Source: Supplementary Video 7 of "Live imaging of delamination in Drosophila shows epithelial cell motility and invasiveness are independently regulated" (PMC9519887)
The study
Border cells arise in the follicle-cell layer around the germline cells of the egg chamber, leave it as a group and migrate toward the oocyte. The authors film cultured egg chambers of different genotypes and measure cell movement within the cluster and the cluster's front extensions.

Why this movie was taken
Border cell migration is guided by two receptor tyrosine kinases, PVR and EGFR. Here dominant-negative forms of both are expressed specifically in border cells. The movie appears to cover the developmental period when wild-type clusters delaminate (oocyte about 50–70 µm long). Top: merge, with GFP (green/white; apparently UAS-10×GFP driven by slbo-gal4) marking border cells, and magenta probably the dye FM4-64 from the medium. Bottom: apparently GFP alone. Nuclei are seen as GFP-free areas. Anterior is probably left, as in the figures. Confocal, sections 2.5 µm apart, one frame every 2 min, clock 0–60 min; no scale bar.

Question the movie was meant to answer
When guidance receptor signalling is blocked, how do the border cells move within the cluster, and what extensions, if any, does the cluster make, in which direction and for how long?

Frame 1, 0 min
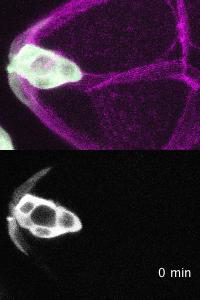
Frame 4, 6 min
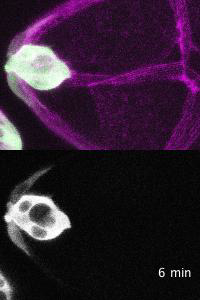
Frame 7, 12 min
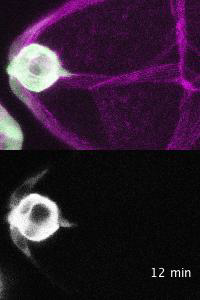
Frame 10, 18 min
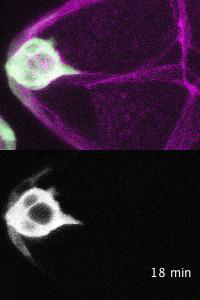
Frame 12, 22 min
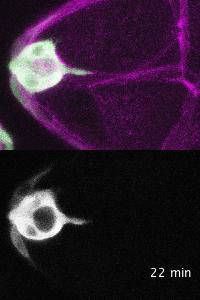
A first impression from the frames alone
The front cell slips back past a nearly stationary polar cell, so the polar cell becomes the foremost body and the long process grows from a front rim with no visible nucleus. Seen: at 0 min a border cell nucleus lies ahead of the large GFP-free area. It slides back and is lost over that area by 6-8 min. The GFP-free area stays at a similar distance from the rear, so its centre goes from about mid-body to clearly in the front half. By 46-48 min only a thin GFP rim separates it from the nurse cells. The 12-30 min process comes from this rim with no nucleus at its base in the section. Known: border cells normally surround the non-motile polar cells, and a leader cell sits in front. Inference: without PVR/EGFR, cells may still protrude but fail to keep a cell body in the lead, so extension is uncoupled from occupying the front. That would explain protrusion without progress better than a lack of protrusion. The earlier notes describe the retreat but not the lasting exposed-polar-cell arrangement.

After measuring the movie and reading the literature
A front border cell slips back over neighbours
In one fly border cell cluster with its guidance receptors blocked, the leading cell's nucleus slid back level with the presumed polar cells and the cluster then grew a process with no nucleus in front of them; one normal cluster also does this in most frames, so loss of guidance is not shown to be the cause.

What is missing comes first: the claim needs other z planes, a polar-cell marker and several clusters per genotype. None is available, so cause is untested.

Border cells surround non-motile polar cells, and the group leaves the epithelium behind a forward process. The first reader saw one guidance-deficient cluster lose its front cell, leaving the polar cells foremost while a process grew from a bare rim, and proposed that receptor loss uncouples protruding from holding the front.

The retreat is real. One nucleus starts ahead of the large GFP-free area, at x = 66, 62 and 55 px at 0, 2 and 4 min, then merges with its outline. From 6 to 52 min, 0 of 24 frames show a nucleus ahead in this section. The front rim thins from 23 to 7-9 px. The area is stationary only early; later it moves about 8 px forward. It is always covered by GFP-positive cytoplasm, so it is not itself the foremost body.

The merge, probably a z projection, shows a small dark disc within the polar outline from 12 min. The simplest reading is that a border cell slid over the face of the polar cells. Its continuity with the first nucleus is inferred. A front nucleus in another plane is not excluded, since the projection misses one at 4 min that the section shows.

The proposed cause is not supported. Wild-type Movie 1 has no nucleus wholly ahead in 30 of 31 frames over an hour, yet makes a longer process. Guidance-deficient Movie 8 has a nucleus ahead in 16 of 31 frames by a rough count. In the shg movie a front nucleus disappears and one returns.

Some measurements point the other way. Wild type has a nucleus forward of the polar centre in 21 of 31 frames, against 3 of 27 here. At 46-52 min its rim is 14-20 px against 8-11 px, though slbo clusters, which make no process, also have a thin cover. And the wild-type projection hints at an out-of-section leading cell in 5 of 31 frames, which weakens that control. The polar area is thus farther forward here than in one wild-type cluster; whether that belongs to the genotype is unknown.

The paper reports replacement of the extending cell in wild type and normal motility here, and Fig. 4A shows this cluster; polar-cell position is not scored there. Sliding along polar cells and loss of the lead are described in PMC5382290. Left as new is one example in this genotype.

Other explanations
(a) Receptor loss prevents a cell body from holding the front (about 12%). For: the differences from the one wild-type cluster just listed. Against: wild type has no nucleus wholly ahead in 30 of 31 frames with a longer process; guidance-deficient Movie 8 has one ahead in 16 of 31 by rough count; slbo clusters also have a thin cover. Needed test: many clusters per genotype in 3D; cannot be run here.
(b) A leading nucleus in a plane not shown (about 15%). For: focus changes; dim process base at 14-16 min; insensitive projection. The wild-type projection has dark spots ahead in 5 of 31 frames, including 48-60 min, shortly before a dim leading cell enters the section (about 70 min). So absence from one section is weak evidence in both genotypes, and the wild-type control is weakened too. Against: no such spot here after 2 min.
(c) The polar pair turning, or overlapping a border nucleus, enlarges and shifts the dark area (contributory, compatible with the best explanation). For: area about 350 to 460 px, two lobes at 48-54 min. No marker separates them.
(d) Drift or bleaching: not the main cause; drift up to 3 px in x against 11 px of nuclear retreat in 4 min.

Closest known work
PMC5382290 (passages opened) is nearest: a leading border cell may later be at the side or rear, and border cells can slide along polar cells and exchange neighbours. Same kind of event; it concerns migrating clusters, and I saw no guidance-receptor mutants in the passages read. What is left as new is only one example before delamination in a double dominant-negative cluster.
PMC9519887 (source, opened): same movie; motion and extensions scored, not front occupancy.
PMC9556596 (passages opened): PVR-DN blocks protrusions, EGFR-DN promotes them; single receptors, no polar-cell position seen.
PMC6718686, PMC8129793 (abstracts only): protrusion restriction and tumbling in other genotypes.

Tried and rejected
Automatic segmentation of all movies: overlays show nuclei merged with the polar area in slbo and slbo+E-cad, and failures in shg and in wild type after about 64 min; those pooled fractions are not used, and the Movie 8 count is rough. A stricter count was limited to this movie and wild type 0-60 min. Its one wild-type hit (14 min, (53,80) against an edge at 52 px) is marginal. Rim thickness depends on how much of the process base is counted as body: wild-type median 23, 18 and 15 px, this movie 14, 12 and 11 px for opening radius 6, 10 and 14, so the difference keeps its sign. Projection minima are insensitive. Pixel size not calibrated. Frames 28-31 left out for focus. Six literature searches gave nothing closer.

